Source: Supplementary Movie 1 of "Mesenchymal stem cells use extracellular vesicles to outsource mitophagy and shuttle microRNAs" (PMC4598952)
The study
The authors culture human bone marrow mesenchymal stem cells (MSCs), study how these cells handle their mitochondria under oxidative stress, and examine their interactions with macrophages.

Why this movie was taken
It is part of the basic description of mitochondria and the autophagy machinery in living MSCs under normal culture conditions; the caption mentions no drug and no macrophages. The cells were infected with baculoviruses encoding two fluorescent proteins: GFP with a mitochondrial targeting leader (green, mitochondria) and RFP fused to LC3 (red, phagophores/phagosomes). Fluorescence is overlaid on differential interference contrast (grey, cell outline and surface). It is a single panel, filmed at 37 °C; the methods describe high-speed swept-field confocal imaging. No clock or scale bar is visible in the two frames seen, and the frame interval and scale are not stated for this movie. The file has 113 frames, of which only about 41 are distinct, so many are repeats.

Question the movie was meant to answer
Where are the mitochondria and the LC3-labelled structures in a living MSC, and how, if at all, do their positions and the cell surface change over time?

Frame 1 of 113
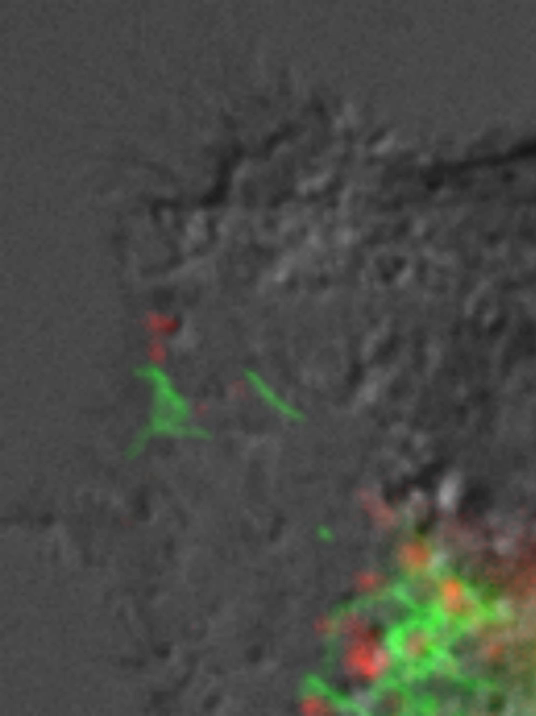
The visible corner of this mesenchymal stem cell is spread flat, with most of its mitochondria massed in the thick region toward the cell body and a few out in the thin peripheral cytoplasm; the nucleus and the rest of the cell lie outside the field. The matrix-targeted GFP shows a dense, interlinked network there, while near the cell margin lie one branched mitochondrion, one single rod and a small fragment. In other cells, kinesin and dynein carry mitochondria along microtubules, and fusion and fission set their shape; these outliers were probably delivered that way, though a still frame cannot show it.

RFP-LC3 reports the autophagy machinery: LC3 is normally diffuse in the cytosol and becomes lipid-anchored to phagophores, which close around cargo and fuse with lysosomes. Here LC3 is already punctate without any stated stress, consistent with basal autophagy. Puncta crowd in and around the central network, and a small cluster sits beside the branched mitochondrion near the edge. Closeness or overlap does not prove engulfment, and because RFP tolerates acid, some puncta may be autolysosomes, or aggregates of overexpressed LC3.

The DIC contrast shows a rough, folded surface toward one margin, probably actin-driven ruffles or small protrusions. The movie will test whether mitochondria and LC3 structures move outward, stay paired, or leave with pieces of that surface.

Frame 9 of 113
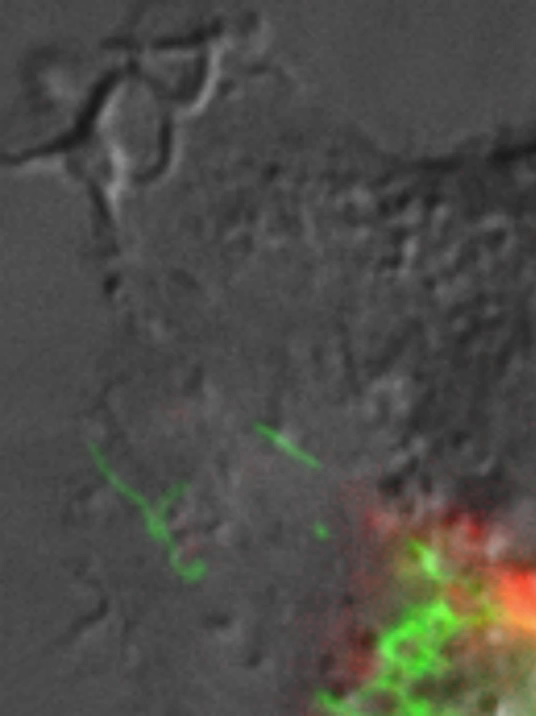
The mesenchymal stem cell has pushed its corner outward, roughly doubling the area it covers there, and is remodelling its mitochondria at the same time. The advanced edge carries large curved folds, probably actin-driven ruffles on a spreading lamella, though blebs or partly detached membrane would look similar. The branched mitochondrion has changed from a compact, three-armed body to a long thread with a side branch and a curled end. Motors pulling along microtubules could stretch it this way, without needing fission or fusion. It moved mainly along the margin, away from the new folds, while the rod shifted a shorter distance partly sideways. The small fragment stayed put, so drift of the whole field cannot explain this; local cytoplasmic flow could contribute.

The LC3 cluster near the branched mitochondrion is gone, with only faint specks close to it now, so that pairing did not last and argues against stable engulfment. In the perinuclear region, the mitochondrial loops remain but the puncta have rearranged, and a bright LC3 mass appears beside them. Movement into or out of focus could explain either change.

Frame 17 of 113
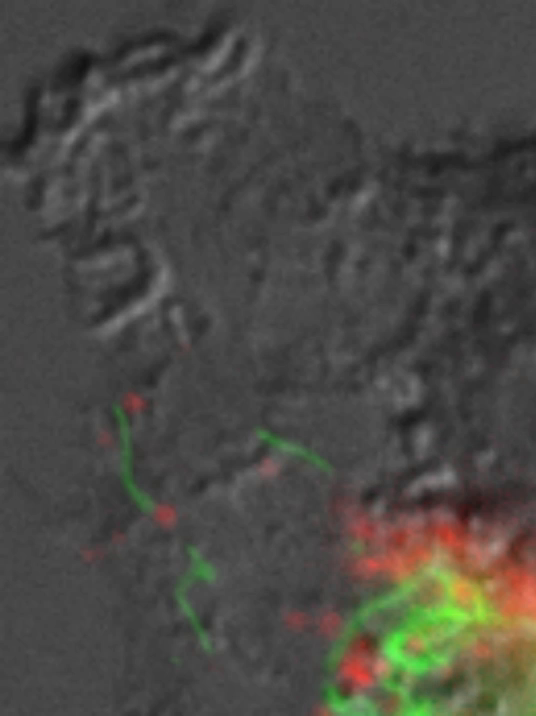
The mesenchymal stem cell now has many discrete LC3 structures in its thin periphery, while its branched mitochondrion appears to have divided. A curved thread and a shorter, kinked piece lie where that mitochondrion was, with a clear gap between them. Fission, usually driven by DRP1 in other cells, is the simplest reading, but the break was not seen and a link could be out of focus.

LC3 puncta sit at both ends of the curved thread, one facing the gap, and another lies beside the little-moved rod. Tip contact could mark phagophores forming at mitochondria or chance encounters; neither mitochondrion is enclosed. The earlier loss of the LC3 cluster is therefore weaker evidence against lasting association, since puncta may simply leave focus.

Near the cell body, a long mitochondrion arches around the network and LC3 fills the cytoplasm outside it. At the corner, the few large folds have given way to many smaller ones spread along the margin, consistent with continuing actin-driven ruffling. No mitochondrion has entered them.

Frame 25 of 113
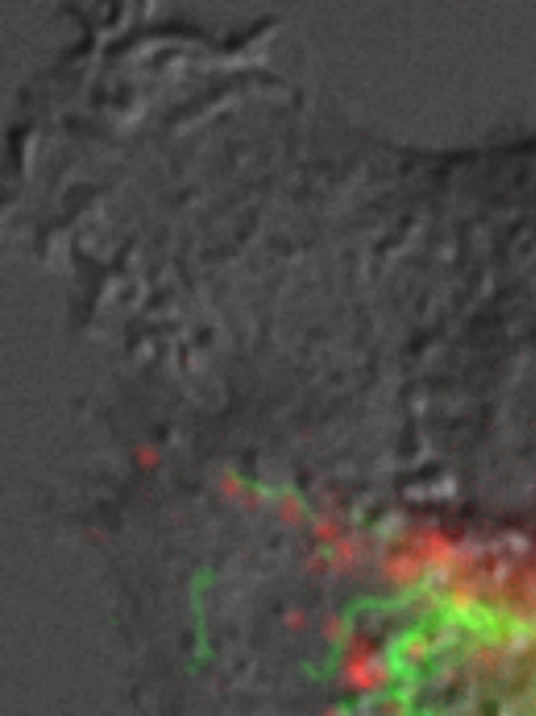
The mesenchymal stem cell is now gathering LC3 structures along a peripheral mitochondrion close to the cell body. A bent thread, probably the earlier rod shifted and flexed, has puncta at its outer end and along one side. More puncta and a small mitochondrial fragment lie between its inner end and the perinuclear LC3 mass. Shared microtubule tracks could align them, as could phagophores forming on the mitochondrion; it remains a thread, not an enclosed body.

The curved thread near the margin has gone, while one LC3 punctum persists in that area with no mitochondrion beside it. The thread may have left focus, or moved inward and joined the rod, so this is not evidence of degradation. The other daughter piece remains separate and has straightened, which supports the earlier division. The arching mitochondrion has buckled and turned a hooked end outward.

At the corner, the folds have reshaped and thin projections extend outward, probably actin-driven, still without visible mitochondria.

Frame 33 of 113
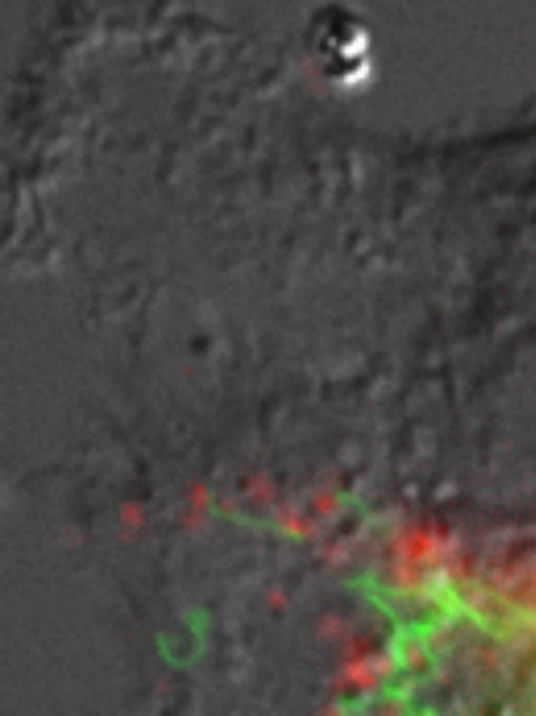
The mesenchymal stem cell's corner folds have largely gone from view. Ruffles may have collapsed or sunk back, as actin-driven ruffles do, but the cell still reaches the limit of the field here and roughness remains there, so the ruffling edge may instead have advanced out of view; a focus shift could flatten the folds too. A rounded, highly refractile body now sits at the margin beside them, with a faint LC3 haze on one side. It could be a bleb or shed vesicle, or debris that drifted in; its sudden appearance leaves its origin open, and it contains no visible mitochondria.

The peripheral mitochondrion has straightened and still carries LC3 puncta at both ends, the inner one partly overlapping its tip. The association has therefore lasted longer than the first cluster did, which favours tethering or local phagophore formation over chance, but the thread is not enclosed. A short mitochondrion nearer the LC3 mass also has a punctum at its tip.

The isolated daughter has curled into a hook without any LC3 beside it. The arching mitochondrion has lost its hooked outer end, and angular branches now stand there, probably through retraction and new contacts or fusion.

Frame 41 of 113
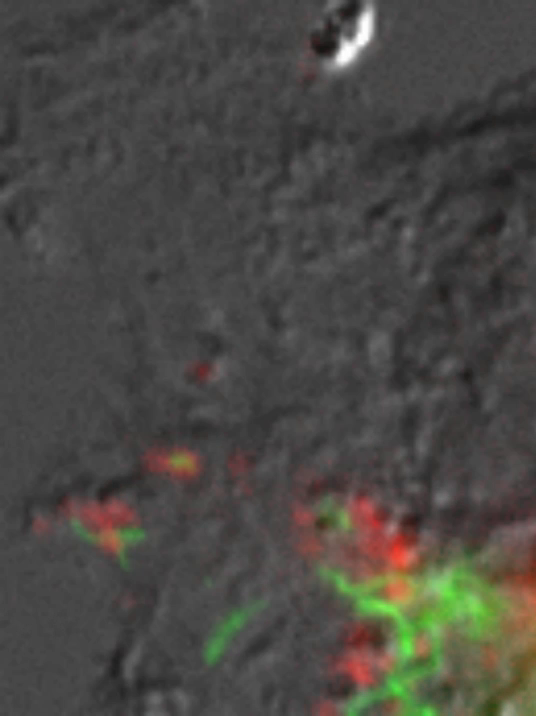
The mesenchymal stem cell now has LC3 and mitochondria closely associated at its outer edge. The straight peripheral mitochondrion is gone. Farther out lie a short, branched mitochondrion overlaid by an LC3 cluster and a compact mitochondrial body overlapping an elongated LC3 structure. The thread may have moved outward, bent or divided, but the change came in one recorded step, so its fate is uncertain.

The compact body is the best candidate so far for mitochondrial capture by a phagophore. Its matrix GFP still shines; GFP dims in acid, so any enclosing compartment has probably not fully acidified. Stacking in depth or movement between channel exposures could also produce the overlap.

Nearer the cell body, LC3 now surrounds much of a small mitochondrial patch beside a dark, vacuole-like spot. The hooked daughter has opened into a gently curved rod, still without LC3, so the association is selective or transient. The refractile body has shifted outward with its faint LC3-channel signal, suggesting that the two are attached, although debris remains possible.

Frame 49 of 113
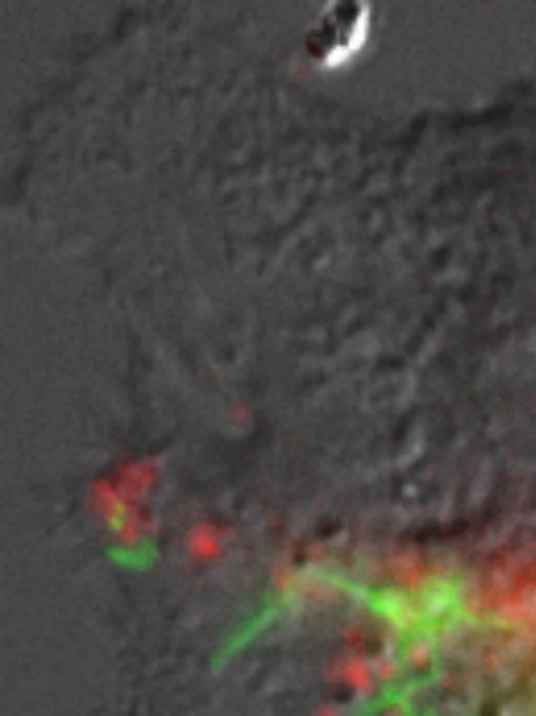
The mesenchymal stem cell's network and its isolated mitochondrial rod have bridged the gap between them while LC3 and mitochondria re-sort at the outer edge. The rod's outer end has stayed where it was, so the rod was not drawn back; its inner end and an outward arm of the network now meet in a continuous bend, with LC3 haze around the junction. Mitofusins and OPA1 drive such fusion in other cells, but touching or overlapping tips would look the same without evidence of matrix mixing.

At the edge, the branched mitochondrion has given way to a short, thick body just beside an LC3 cluster, with a tiny mitochondrial spot still overlapping the cluster. That spot could be the earlier compact body moved outward, or a fragment of the branched one. A bright LC3 punctum lacking GFP lies inward; quenched cargo is possible, but so is an LC3 structure that never held a mitochondrion. The earlier capture therefore remains unproven.

The LC3-bordered mitochondrial patch near the cell body is gone, perhaps merged into the network or out of focus. The surface folds have rearranged, yet the refractile body has barely moved.

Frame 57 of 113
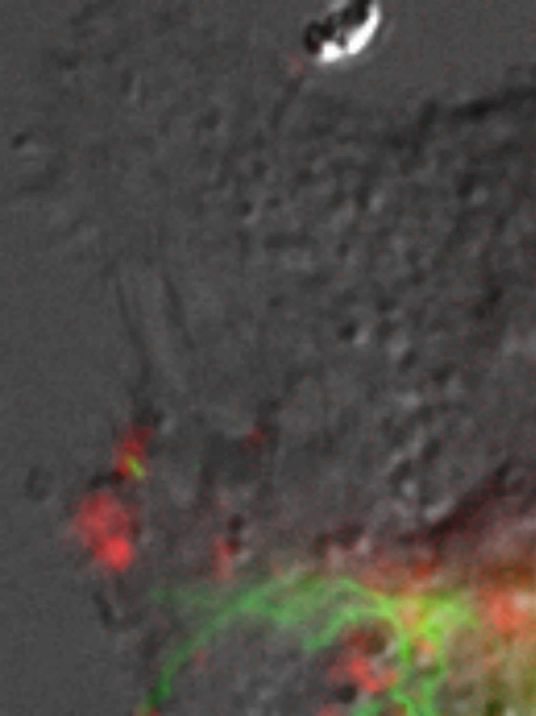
The mesenchymal stem cell is extending its mitochondrial network outward while the LC3 cluster at its edge splits or spreads apart. Where the rod met the network, a long curved mitochondrion now runs without a visible gap through the outer cytoplasm until it leaves the field, with a small LC3 spot beside it there. Its true end is not seen. The continuity favours fusion over mere contact, though matrix mixing remains untested. Motors probably pull the new arm along microtubules. A second, fainter arm points straight toward the LC3-rich margin.

At the edge, a larger LC3 mass holds no visible GFP, while a smaller one still overlaps a tiny mitochondrial rod. That pairing has survived their shared displacement, strengthening the case for tethering or capture. The thick mitochondrial body has disappeared; it may have joined the faint outer arm, left focus or been quenched.

The surface folds have flattened into fine granules, with long parallel ridges near the margin. A thin strand now seems to link the refractile body to the cell, supporting attachment. Small rounded bodies outside the edge could be shed vesicles or debris; neither carries visible GFP or LC3.

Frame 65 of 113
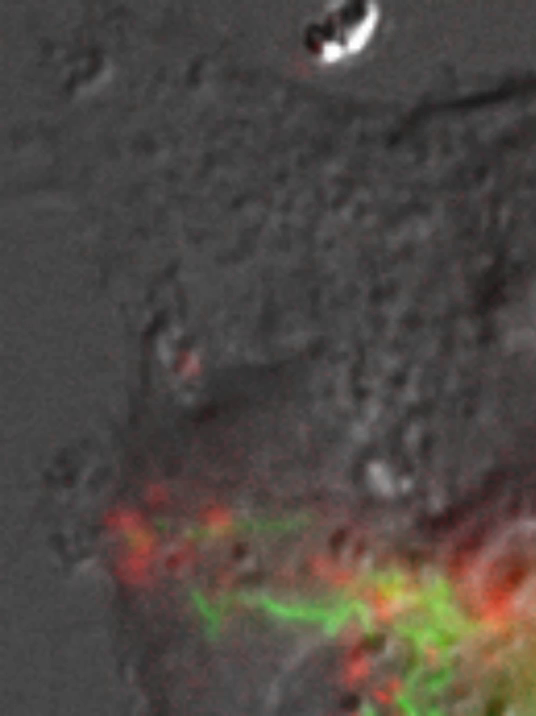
The mesenchymal stem cell has reorganised its outer cytoplasm: mitochondria now reach straight toward the LC3-rich edge, and the long curved arm has gone. A shorter, bright mitochondrion projects from the network and ends in a small branched tip, joined to it by a dimmer but unbroken stretch, so no division is shown. The curved arm probably swung or partly retracted into this one, which neither confirms nor undoes the apparent fusion.

The large LC3 mass has given way to several puncta along the margin. Weak, diffuse GFP overlaps one cluster, and another punctum lies on a faint, thin mitochondrial thread. The distinct rod-LC3 pair can no longer be identified; the blurred overlap could be that rod out of focus or partly quenched, but does not prove capture.

The edge cytoplasm looks smoother and fuller, with more diffuse LC3 than before, a rise far larger than in the distant cytoplasm, probably because cytoplasm flowed in as the ridges collapsed. Nearby, a new surface protrusion carries LC3 without visible GFP. The strand to the refractile body has disappeared, leaving its attachment uncertain.

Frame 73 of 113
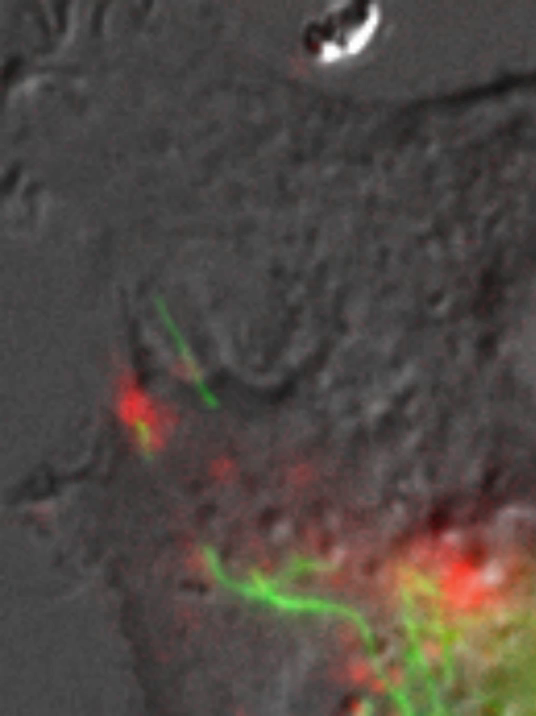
The mesenchymal stem cell has now sent a mitochondrion along its margin toward the ruffling corner, farther in that direction than any seen so far, though still short of the main corner folds. This thin, straight thread is probably the faint one near the LC3 puncta, carried outward and turned along a microtubule. It crosses a weak LC3 spot where the LC3-bearing protrusion stood, so the mitochondrion may have come to the LC3 rather than brought it. That protrusion has flattened, and a curved, U-shaped fold has formed alongside.

The scattered edge puncta have given way to one dense LC3 cluster, overlapping a short mitochondrial rod. If this is the earlier pair, the blur was defocus rather than quenching; the rod's GFP has fully recovered, so capture into an acidic compartment remains unsupported.

The network's arm has thickened and brightened into a long, branched mitochondrion along its whole length, by coming into focus, by fusion with neighbours, or both. A new thin projection outside the edge carries faint LC3 but no visible mitochondrion, so no transfer outward is shown.

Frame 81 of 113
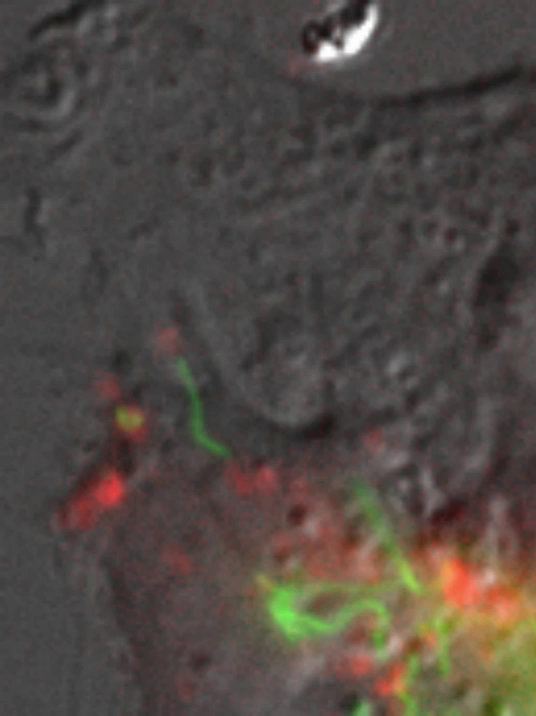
The mesenchymal stem cell has separated its edge LC3 cluster into two parts and rounded up the mitochondrion there. The short rod is now a compact, curled, almost ring-like body with the same total GFP, with LC3 overlapping it and bordering one side. This is a stronger candidate for phagophore capture than the rod was, but mitochondria also round up or curl into rings without autophagy, and the persisting matrix GFP argues against full acidification. A larger LC3 mass without visible GFP now stretches outward at the margin, where the thin projection stood. It may be entering that protrusion, but it remains next to the cell, so release is not shown.

The thread along the margin has bent and shifted back toward the cell body, leaving an LC3 spot just beyond its outer tip, so their crossing was brief. The long branched mitochondrion has drawn in and looped, probably as motor tension changed, while another now extends from the perinuclear region toward the fold. That fold has sharpened and new ones have appeared along the margin, consistent with renewed actin-driven ruffling.

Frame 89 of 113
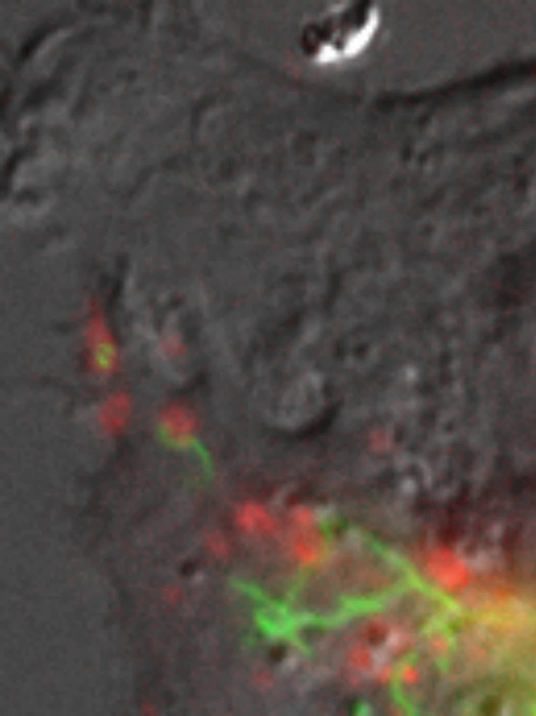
The mesenchymal stem cell has carried its best capture candidate along the margin toward the ruffling corner. The small ring-like mitochondrion now lies within a tapered LC3 structure, with LC3 on most sides. Their shared movement strengthens the case for tethering or phagophore enclosure, although the body still holds nearly all its matrix GFP and overlap in depth remains possible. The neighbouring GFP-free LC3 mass has probably moved the same way and rounded up; the outward extension at its former site is gone, so the earlier suggestion of entry into a protrusion is weakened.

The marginal thread now looks shorter, its outer end curving around one side of an LC3 body. This could be a new phagophore contact or a chance bend.

Near the cell body, the looped mitochondrion has opened into a branched network that appears to meet the fold-directed mitochondrion, through fusion or crossing. Brighter LC3 bodies gather at its outer side. Larger folds have risen at the far corner, consistent with continued actin-driven ruffling; no mitochondrion has left the cell.

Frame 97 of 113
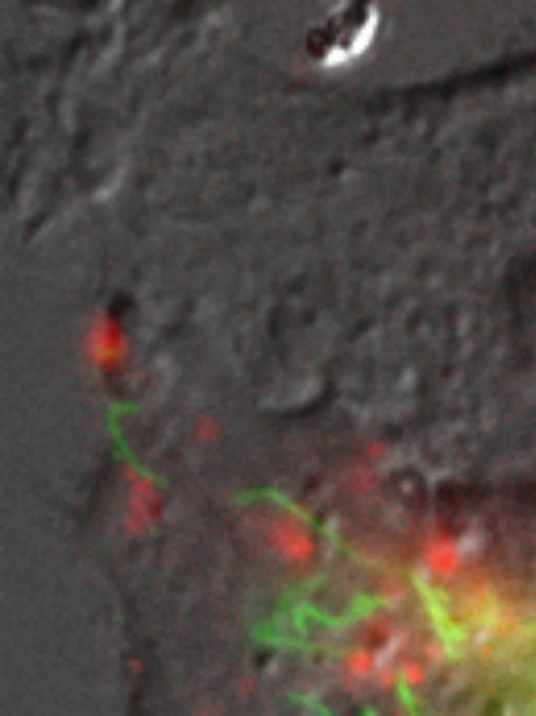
The mesenchymal stem cell has compacted its best capture candidate into one bright LC3 body at nearly the same place on the margin. The mitochondrial ring is now a weak patch with about 40% less GFP, while the LC3 there has nearly doubled and the neighbouring GFP-free LC3 mass has disappeared, probably merged into it. A nearby mitochondrial thread did not dim, so bleaching does not explain the loss. Phagophore closure followed by early acidification would fit, because GFP loses signal in acid more readily than RFP (PMC4207750). Tilt or defocus of the ring fits too: an earlier GFP drop of about a third at this edge recovered fully if the same mitochondrion was seen. The body lies against a steep surface bump, so it may be entering a bleb; it has not detached.

A hooked mitochondrial thread, probably the marginal one, now lies along the edge with an LC3 cluster at its inner end. If it is the same thread, its curve around an LC3 body did not lead to engulfment.

Near the cell body, the network has loosened into zigzags and separated from the fold-directed mitochondrion, which favours crossing or a brief junction over lasting fusion. That mitochondrion now reaches past an LC3 mass. At the far corner, broad folds have become many ridges, consistent with ongoing actin-driven ruffling.

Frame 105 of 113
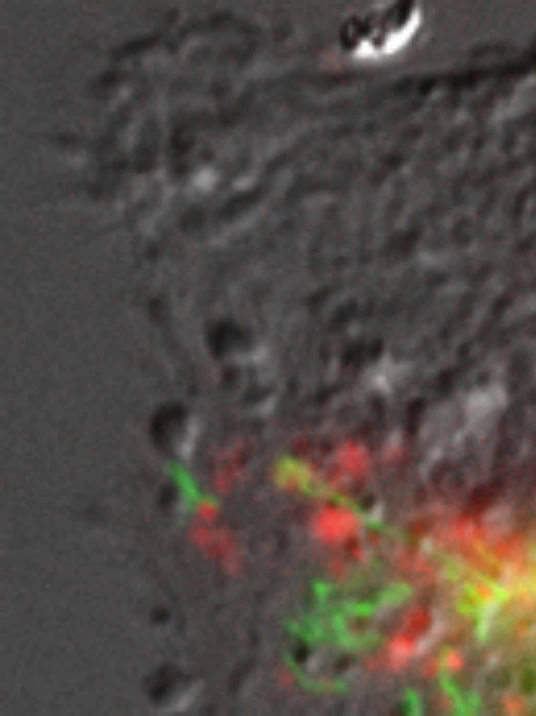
The mesenchymal stem cell no longer shows its best capture candidate: the LC3 body with the weak GFP patch is gone from the margin. Several rounded surface bumps now line that edge, probably blebs, but none carries visible LC3 or GFP. The body could have been shed, moved inward or left focus; because the change falls in one recorded step, neither release nor digestion is shown.

The hooked mitochondrion is now a short, straight rod just inside one bump, and its inner end still touches an LC3 cluster. That contact has outlasted its change of shape, which favours tethering over chance. The fold-directed mitochondrion has straightened, and its swollen tip now overlaps LC3, a possible new phagophore contact, or simply stacking in depth.

At the far corner, the edge appears to have drawn in beyond the shared field shift, leaving a crumpled lobe with fine projections, consistent with retraction fibres or filopodia. No mitochondria enter them.

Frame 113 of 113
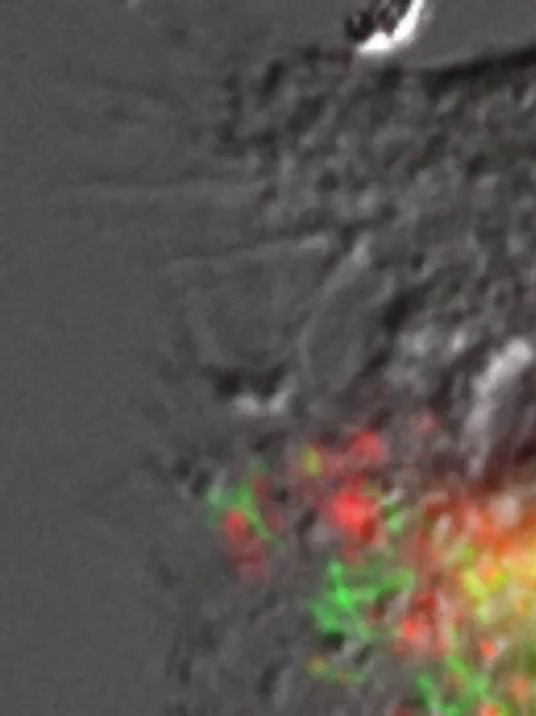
The mesenchymal stem cell has pulled its thick, granular cytoplasm back from the far corner, well beyond the small shared field shift. Thin straight lines now cross the vacated area, with smooth, faintly outlined sheets nearby. Myosin II contraction and loss of adhesions probably left retraction fibres and a very thin lamella, though a lower focal plane could exaggerate this. Most of the rounded blebs along the edge have gone or flattened, but a pair of steep bumps remains beside the thin sheet, without visible LC3 or GFP.

The fold-directed mitochondrion no longer looks continuous: its swollen tip persists as a small GFP spot overlapping LC3, separated from short pieces beside the large LC3 mass. Fission that isolates a tip for phagophore capture would fit, but the middle may simply be out of focus. The edge rod has spread into a broader, branched body, moving inward with its LC3 cluster still alongside, which strengthens the case for tethering.

This last image is brighter overall with less diffuse LC3 signal, so faint LC3 cannot be compared with earlier. By the end, mitochondria and LC3 have repeatedly met near the moving edge, but neither completed engulfment nor release of a mitochondrion has been shown.

